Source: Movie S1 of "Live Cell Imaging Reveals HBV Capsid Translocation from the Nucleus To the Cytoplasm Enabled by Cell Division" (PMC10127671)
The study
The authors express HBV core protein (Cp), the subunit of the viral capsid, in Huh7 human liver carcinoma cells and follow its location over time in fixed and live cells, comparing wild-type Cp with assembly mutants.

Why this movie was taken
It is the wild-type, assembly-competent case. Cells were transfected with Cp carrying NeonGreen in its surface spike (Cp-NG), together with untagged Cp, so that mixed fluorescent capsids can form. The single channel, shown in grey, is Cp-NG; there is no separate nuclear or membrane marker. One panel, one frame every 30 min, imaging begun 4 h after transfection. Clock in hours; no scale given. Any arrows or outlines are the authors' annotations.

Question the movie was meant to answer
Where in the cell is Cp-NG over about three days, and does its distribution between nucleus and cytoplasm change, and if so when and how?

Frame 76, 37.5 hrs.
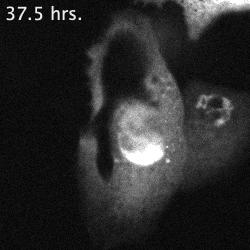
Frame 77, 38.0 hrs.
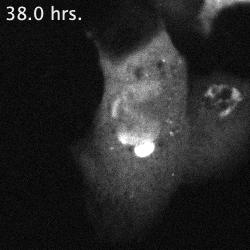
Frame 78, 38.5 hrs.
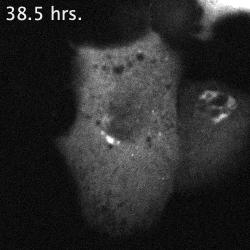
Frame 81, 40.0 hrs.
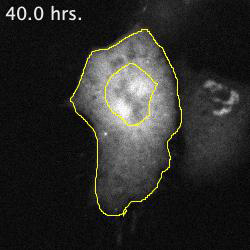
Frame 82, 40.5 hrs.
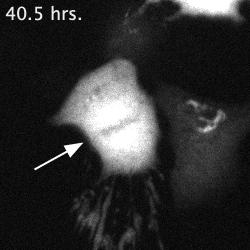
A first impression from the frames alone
Interphase contrast goes past equality to reversal, reaching about the level later seen in the post-mitotic nuclei. Seen: the nucleus was about twice as bright as the cytoplasm up to 34 h, but at 38.5 h the central area holds about 0.6 of the cytoplasmic signal, with no visible division. The daughters' nuclei later hold about 0.5-0.6. Inference: mixing through a hole should tend toward equality, so a reversal needs exclusion by chromatin, resealing with assembled Cp kept out, or fast export. The similar end level suggests that interphase release and mitosis may expose the same state of Cp. The partial recovery to about 0.9 by 39.5 h is unexplained, because the daughters did not recover. A focal shift could contribute to both.

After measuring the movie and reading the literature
A nucleus empties of viral protein, then refills
In one filmed liver-cancer cell, about two hours before it divided, hepatitis B core protein seemed to burst out of the nucleus, leaving it dimmer than the cytoplasm, and the nuclear signal then came back within about 90 minutes.

What cannot be tested comes first: there is no envelope marker, no z-stack, no inert reference protein, and the event occurs in one cell only (1 of 3 followed cells). Rupture and the role of capsid assembly are therefore inferences.

Hepatitis B core protein gathers in the nucleus and later appears in the cytoplasm. The source paper argues that the transfer happens mainly when the nucleus dissolves at mitosis. The question is whether this cell's nucleus had already lost protein before mitosis, and past simple mixing.

The brightness change is real. The nucleus was twice as bright as adjoining cytoplasm at 36 h (2.05) and 0.61 of it at 38.5 h, then 0.77, 0.91 and 1.34 at half-hour steps. Discs placed elsewhere reach 0.6 only in this dark area. The value depends on the outline, 0.61 to 0.78. The cell was still flat at 39.5 h; a metaphase plate appears at 40.5 h.

The images suggest the route. At 37.5 h, as a gap opens beside the nucleus, protein is packed into a cap at one pole; at 38.0 h the cap carries a round bleb; at 38.5 h only a rim remnant is left. The nuclear footprint lost about 336k units and the rest of the cell gained about 453k. The gain exceeds the loss, so cell shape or focus also changed. A neighbouring nucleus stayed sharp, which excludes a whole-plane shift but not movement of this nucleus alone.

Why below equality? After mitosis, two V124W daughters are dim (0.42, 0.37) and two assembly-defective Y132A daughters are nearly even (0.95, 0.95). That fits large assembled particles being kept out, but it is carried over from mitosis, one cell per construct.

The proposed common end state is not supported. Daughters began lower, 0.39-0.40 at 42 h, and the lower one stayed at 0.52-0.55 until 47 h apart from one value of 0.69, while the interphase nucleus was back to 0.9 in an hour. A lasting hole, import of dimers, or rounding could explain the return.

The paper plots the dip and rebound in Fig. 4D inside a box labelled as a division event and does not discuss them. Rupture, fast recovery of NLS proteins and size-dependent handling are known (PMC10933478). What is left is a single, reversible, pre-mitotic loss of a viral core protein. Because the nucleus had refilled by 40 h, the paper's mitotic transfer still stands for this cell; it was just not the first loss.

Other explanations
1. This nucleus left the focal plane and returned (about 20%). For: one plane, no marker, a gap opening beside the nucleus at 37.5 h, nucleus moving, budget overshoot, and the rebound to 1.34. Against: neighbour sharpness unchanged (this excludes a whole-plane shift only), non-nuclear signal rises, bleb and remnants. Live optical mode not stated in the Methods passage read.
2. Early mitotic envelope breakdown (about 15%). For: metaphase two hours later. Against: flat cell and authors' nuclear outline at 39.5 h, polar extrusion.
3. Chromatin exclusion that any inert protein would show (about 30%, compatible with rupture; this is the refuting case named in the finding, not testable here). Against, indirectly: Y132A about 0.95 after mitosis.
4. Fast export through pores (about 5%). Against: localised cap and bleb, 30-60 min timing.
5. Display or encoding artefact (below 5%). Background steady at 12-13, neighbour unchanged; saturation before the event would make the fall an underestimate.

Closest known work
Nearest, opened: PMC10933478. In ruptured interphase U2OS nuclei GFP-NLS is lost and recovers; a 118 kD signal-less protein enters and stays at least 150 min, but is kept out of post-mitotic nuclei. Same: fast loss and recovery of an NLS protein, and a rupture/mitosis difference. Differs: no viral protein; no reversal below cytoplasm in the passages read.
PMC10127671 (opened): same cell; plots the dip, credits division, reports assembly-dependent cytoplasmic retention.
PMC8545122 (opened by keyword): core protein moves between nucleolus, nucleus and cytoplasm with time and concentration; no rupture or mitosis result in those passages.
PMC8657813 (search abstract only): transient interphase rupture from cytoskeletal compression, ESCRT repair.
Left as new: one example with HBV core protein, with a reversal and a return.

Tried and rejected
Random cytoplasmic texture: rejected by the placement null. Whole-plane defocus: rejected by neighbour sharpness; z movement of this nucleus alone not rejected. Fixed-threshold bright nuclear sum discarded because cytoplasm crosses the threshold from 39.0 h. Equal depletion at rupture and mitosis: not supported (0.61 against a 0.39-0.40 minimum, different recovery). Daughter ratios from 48 h on (0.61-0.86) not used because the hand ellipses became unreliable; they could also mean slow daughter recovery, which the paper reports.

